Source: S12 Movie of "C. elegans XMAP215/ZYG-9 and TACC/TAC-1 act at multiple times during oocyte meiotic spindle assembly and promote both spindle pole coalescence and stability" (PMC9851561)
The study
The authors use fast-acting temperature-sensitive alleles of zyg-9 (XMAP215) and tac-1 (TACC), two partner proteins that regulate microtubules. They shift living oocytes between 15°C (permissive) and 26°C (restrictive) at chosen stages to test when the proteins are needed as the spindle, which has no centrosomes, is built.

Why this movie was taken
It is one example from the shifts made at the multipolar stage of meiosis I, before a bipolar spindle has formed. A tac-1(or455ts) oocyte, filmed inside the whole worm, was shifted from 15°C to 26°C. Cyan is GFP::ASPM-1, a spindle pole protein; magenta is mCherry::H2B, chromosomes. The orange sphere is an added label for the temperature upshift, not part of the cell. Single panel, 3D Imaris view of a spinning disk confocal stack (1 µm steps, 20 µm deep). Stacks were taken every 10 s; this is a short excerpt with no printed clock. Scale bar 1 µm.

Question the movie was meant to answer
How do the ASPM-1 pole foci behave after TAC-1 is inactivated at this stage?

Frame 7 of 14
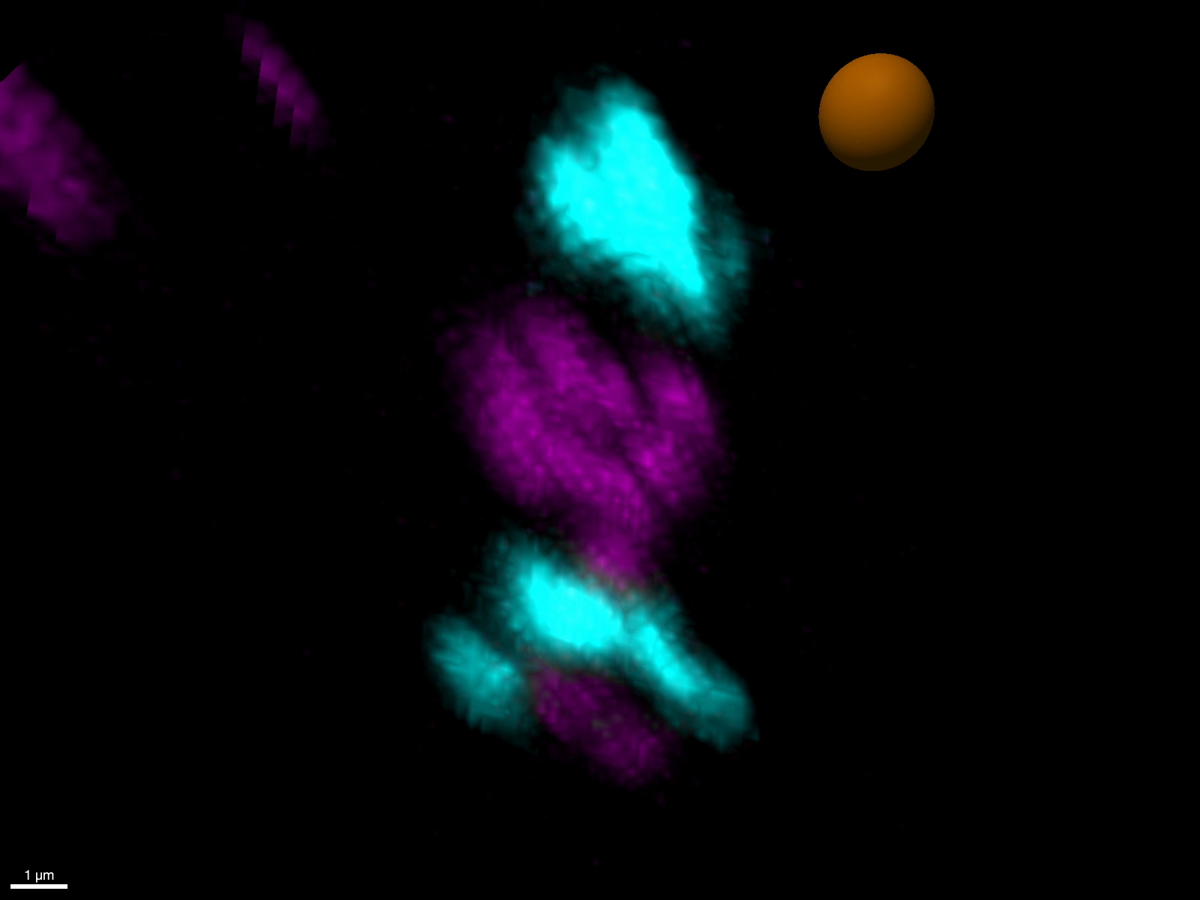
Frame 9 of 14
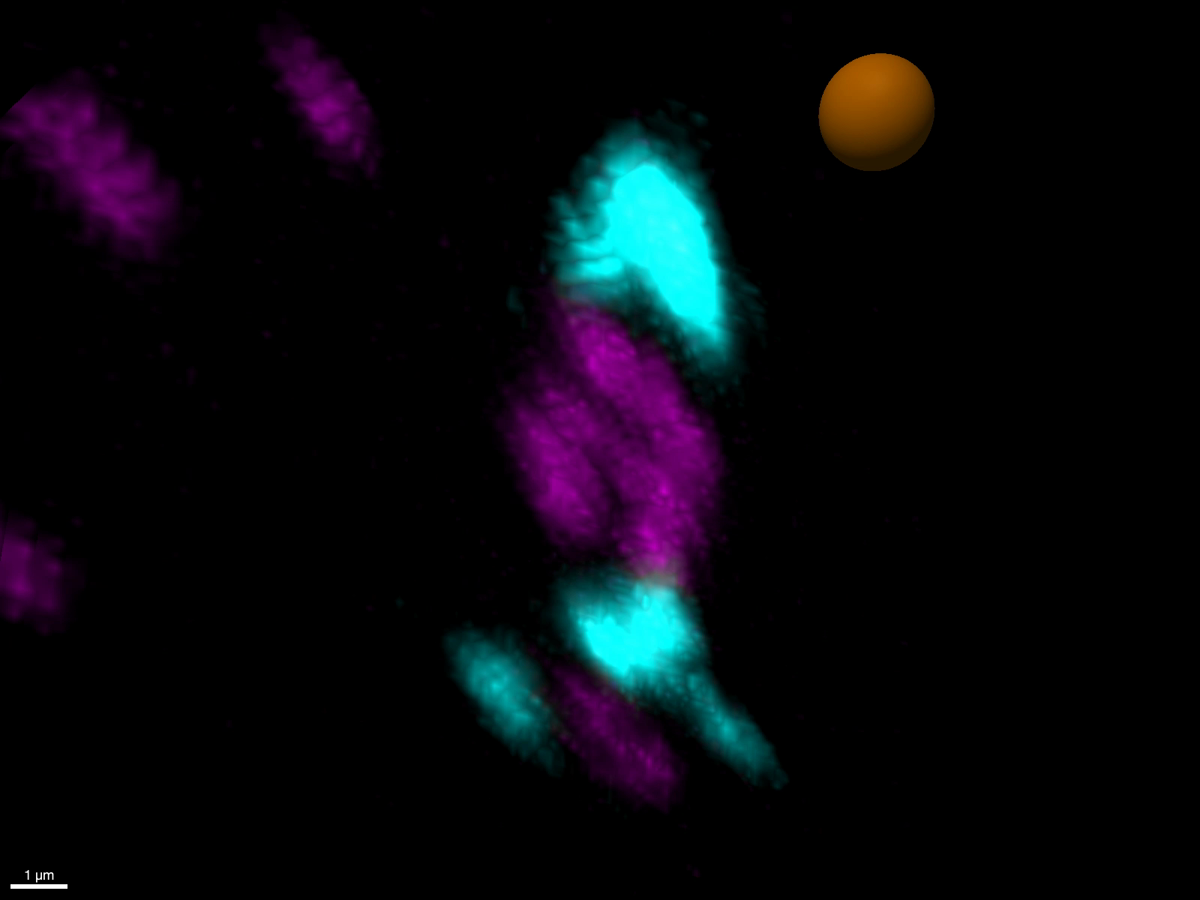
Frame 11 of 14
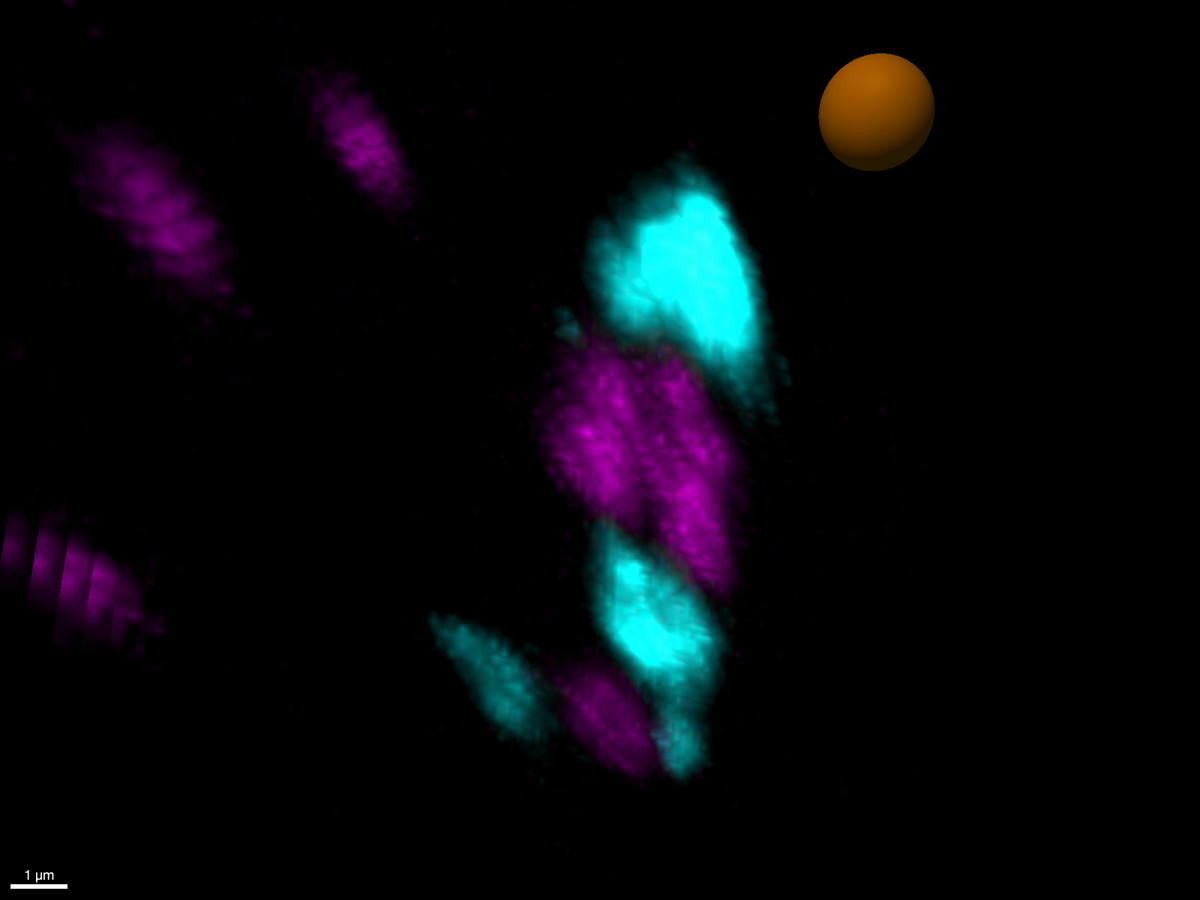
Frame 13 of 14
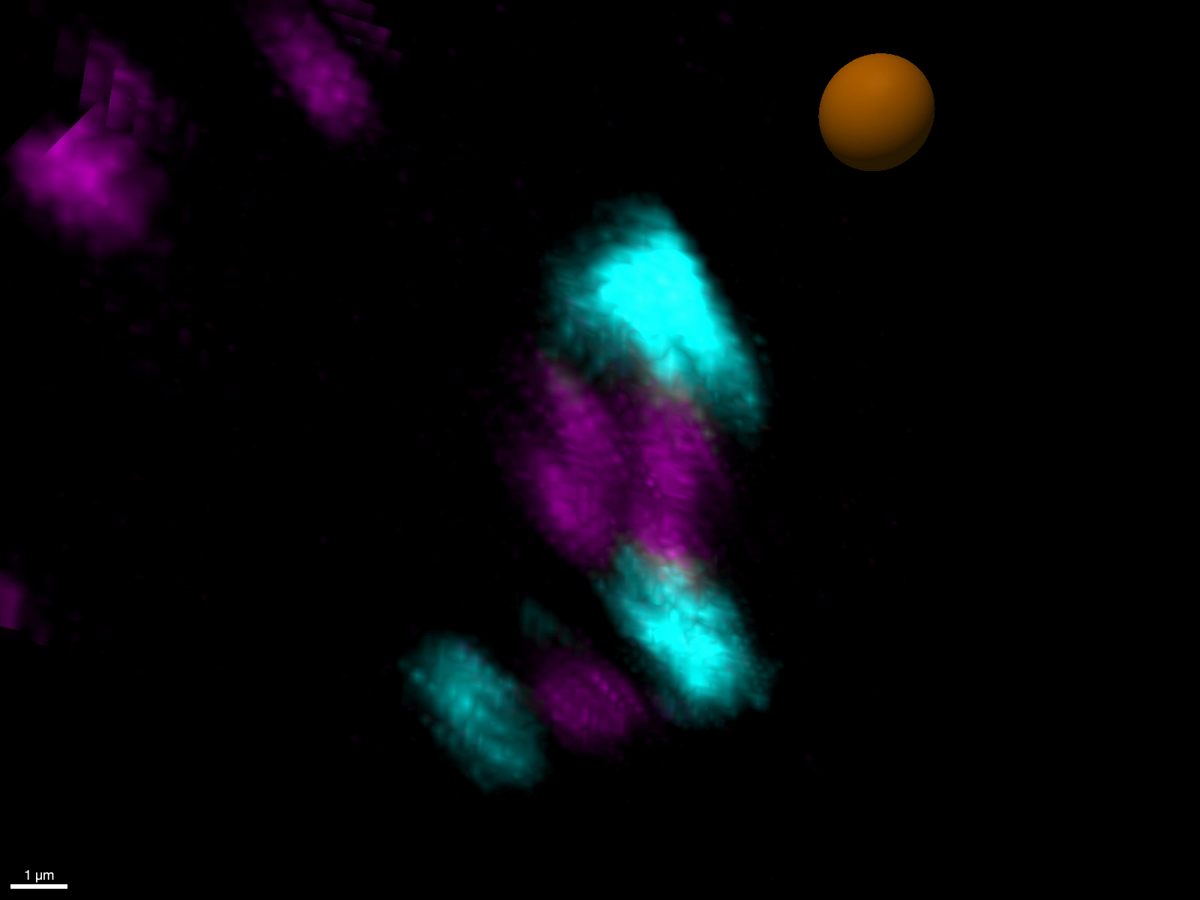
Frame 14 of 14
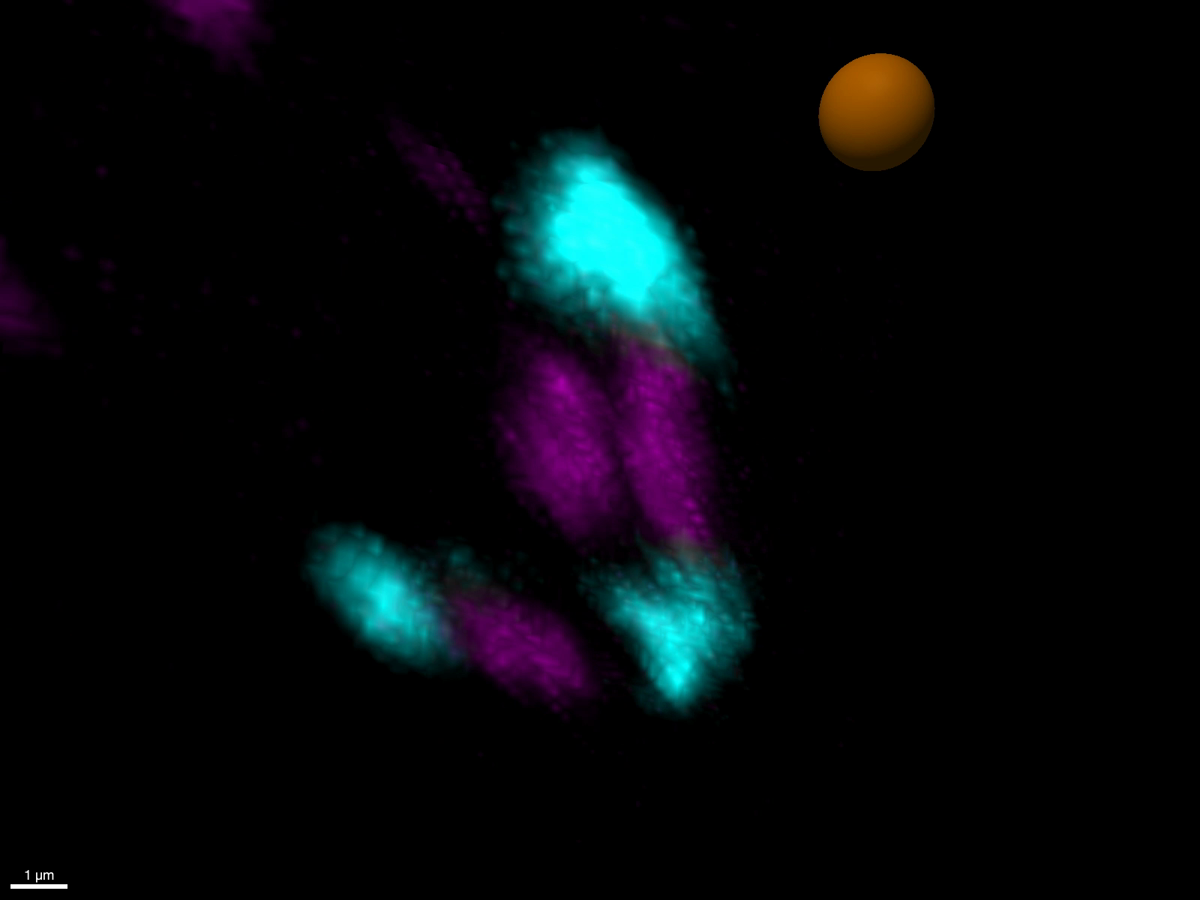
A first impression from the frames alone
The spindle becomes L-shaped: a single bivalent lies on its own side axis and shares the merged pole with the main spindle. Seen: by frames 13-14 the outlying bivalent has the satellite at one end and the merged pole toward the other, while the main bivalents lie between the merged and large poles. In frame 14 the outlying bivalent is tilted strongly away from the main group. Three poles are therefore arranged as two axes meeting at a shared vertex, not as a disordered trio. Known: C. elegans meiotic chromatin can support microtubule assembly without centrosomes, and the notes cite small spindle-like structures around single bivalents after ZYG-9 knockdown. Inference: one bivalent may stabilise a pole of its own, so the third pole persists because it has become part of a local bipolar unit rather than because coalescence is generally weak.

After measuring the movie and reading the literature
One chromosome pair lines up with a split-off pole
In one worm egg cell losing the protein TAC-1, a fragment breaks off a spindle pole and one chromosome pair ends up, in the projected view, between that fragment and the neighbouring pole, giving a bent three-pole spindle of a kind already described for this pathway.

Two things this finding needs cannot be tested: whether the bivalent and the poles line up in three dimensions, and whether microtubules join them. The movie is one rendered view without tubulin.

When TAC-1 is switched off while an oocyte is gathering many small poles into two, poles fuse and then break apart. Here a fragment of the left pole stays behind as its core joins the right pole between frames 6 and 7. One bivalent has meanwhile slipped out of the main group beside these poles.

The first reader saw that bivalent gain its own axis between fragment and merged pole. In projection this holds for the last two frames only. In frames 7-11 the bivalent lies 65-95 pixels off that line; by frames 13-14 it is 33-35 pixels off and near the middle, and the angle at it has opened to 144-155 degrees. The bend between the three poles was there from frame 7.

Blur complicates this. The smaller bystander DNA body tilts 33-39 degrees in 9 of 9 frames, and the outlier shares roughly that tilt before frame 12. Its later turn to 62-77 degrees is not shared by the smaller bystander in frames 12-13, but a larger, clipped one does change in frame 13, and frame 14 has no control.

A single bivalent alone between a small pole and its neighbour recurs in 1 of 3 other mutant upshift movies: S14, in 9 of 9 frames from 50 to 58, although not after the view changes at frame 59. S6 has only a looser case, a chromosome group between two of three poles. S15 has none, nor does the control S13. The order, split first and alignment later, was traced only here.

The simplest account is that splitting leaves three poles and a nearby bivalent then settles between two of them. Speaking against a clean order, the bivalent was already leaving the plate before the split. That the bivalent stabilises the third pole is untested. The fragment's displayed signal rises from 0.32M to 1.10M in frames 11-14, but this is one cell, and the fragment already existed for six frames without an aligned bivalent.

The same group reported small spindle-like structures around individual bivalents after ZYG-9 knockdown (PMC7328010), and the source paper links ectopic poles to displaced bivalents in 9 of 11 metaphase-upshift oocytes with congression errors. It cites this movie only for splitting. What is left is one earlier-stage case with its order visible. Several figures of the paper, including Fig 2, S3 and S5, were not opened.

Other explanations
1. The bivalent stabilises its own pole, so the third pole persists as a local two-pole unit (first reader's idea). About 15%. For: satellite signal falls, then rises with alignment; spindle-like structures round single bivalents after ZYG-9 knockdown. Against: 1 oocyte, two or three frames, rendered intensity, and the movie ends at f14, so persistence is not seen. The satellite also exists for f7-12 without an aligned bivalent. In S14 the small pole stays about the same size (3,869-6,306 px, f49-66) while its neighbours change, though the view changes too and bivalents were not tracked by identity.
2. Projection: satellite and bivalent are not collinear in 3D. About 15%. For: single rendered view, strong axial blur, larger bystander's tilt changes in f13. Against: gradual change over f10-14; smaller bystander steady in f12-13.
3. The displaced bivalent causes the split by pulling pole material. About 10%. For: it lies by the left pole before the split. Against: at the split it lies below and between both lower foci, not beyond the fragment.

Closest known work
PMC7328010 (opened, keyword passages), nearest: after ZYG-9 knockdown "small spindle-like structures often appeared to form around individual or small groups of bivalents"; foci fuse and break apart; ten of 20 oocytes segregated three masses. Same: local spindle-like unit round one bivalent, same pathway. Differs: RNAi of the partner protein; no order of split then alignment in the passages read. 
PMC9851561 (source, opened in passages): ectopic pole with displaced bivalent, 9 of 11, at metaphase. Same association, later stage.
PMC9757581 (opened in passages): acute ZYG-9 loss fragments poles and gives multipolar spindles; tac-1(RNAi) similar. No single-bivalent axis in the passages read.
Left as new: one tac-1 oocyte in which the fragment is seen to split off first and the bivalent comes into line about 60 s later.

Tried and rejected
- Reading the outlier's long axis in f5-11 as biological: rejected, mostly blur direction.
- Explaining the late tilt by a view change: not supported by the smaller bystander in f12-13, but the larger one changes in f13 and f14 has no control.
- An ASPM-1 bridge: none on the axis; no positive control for the measurement, so this counts for little.
- Counting S6 as a single-bivalent repeat: withdrawn, the group is probably more than one bivalent.
- Enrichment test of fragments next to bivalents: not possible with so few movies.
- Matching S12 to a figure row to learn its fate: no match.
- Further searches found no closer paper by title and abstract.

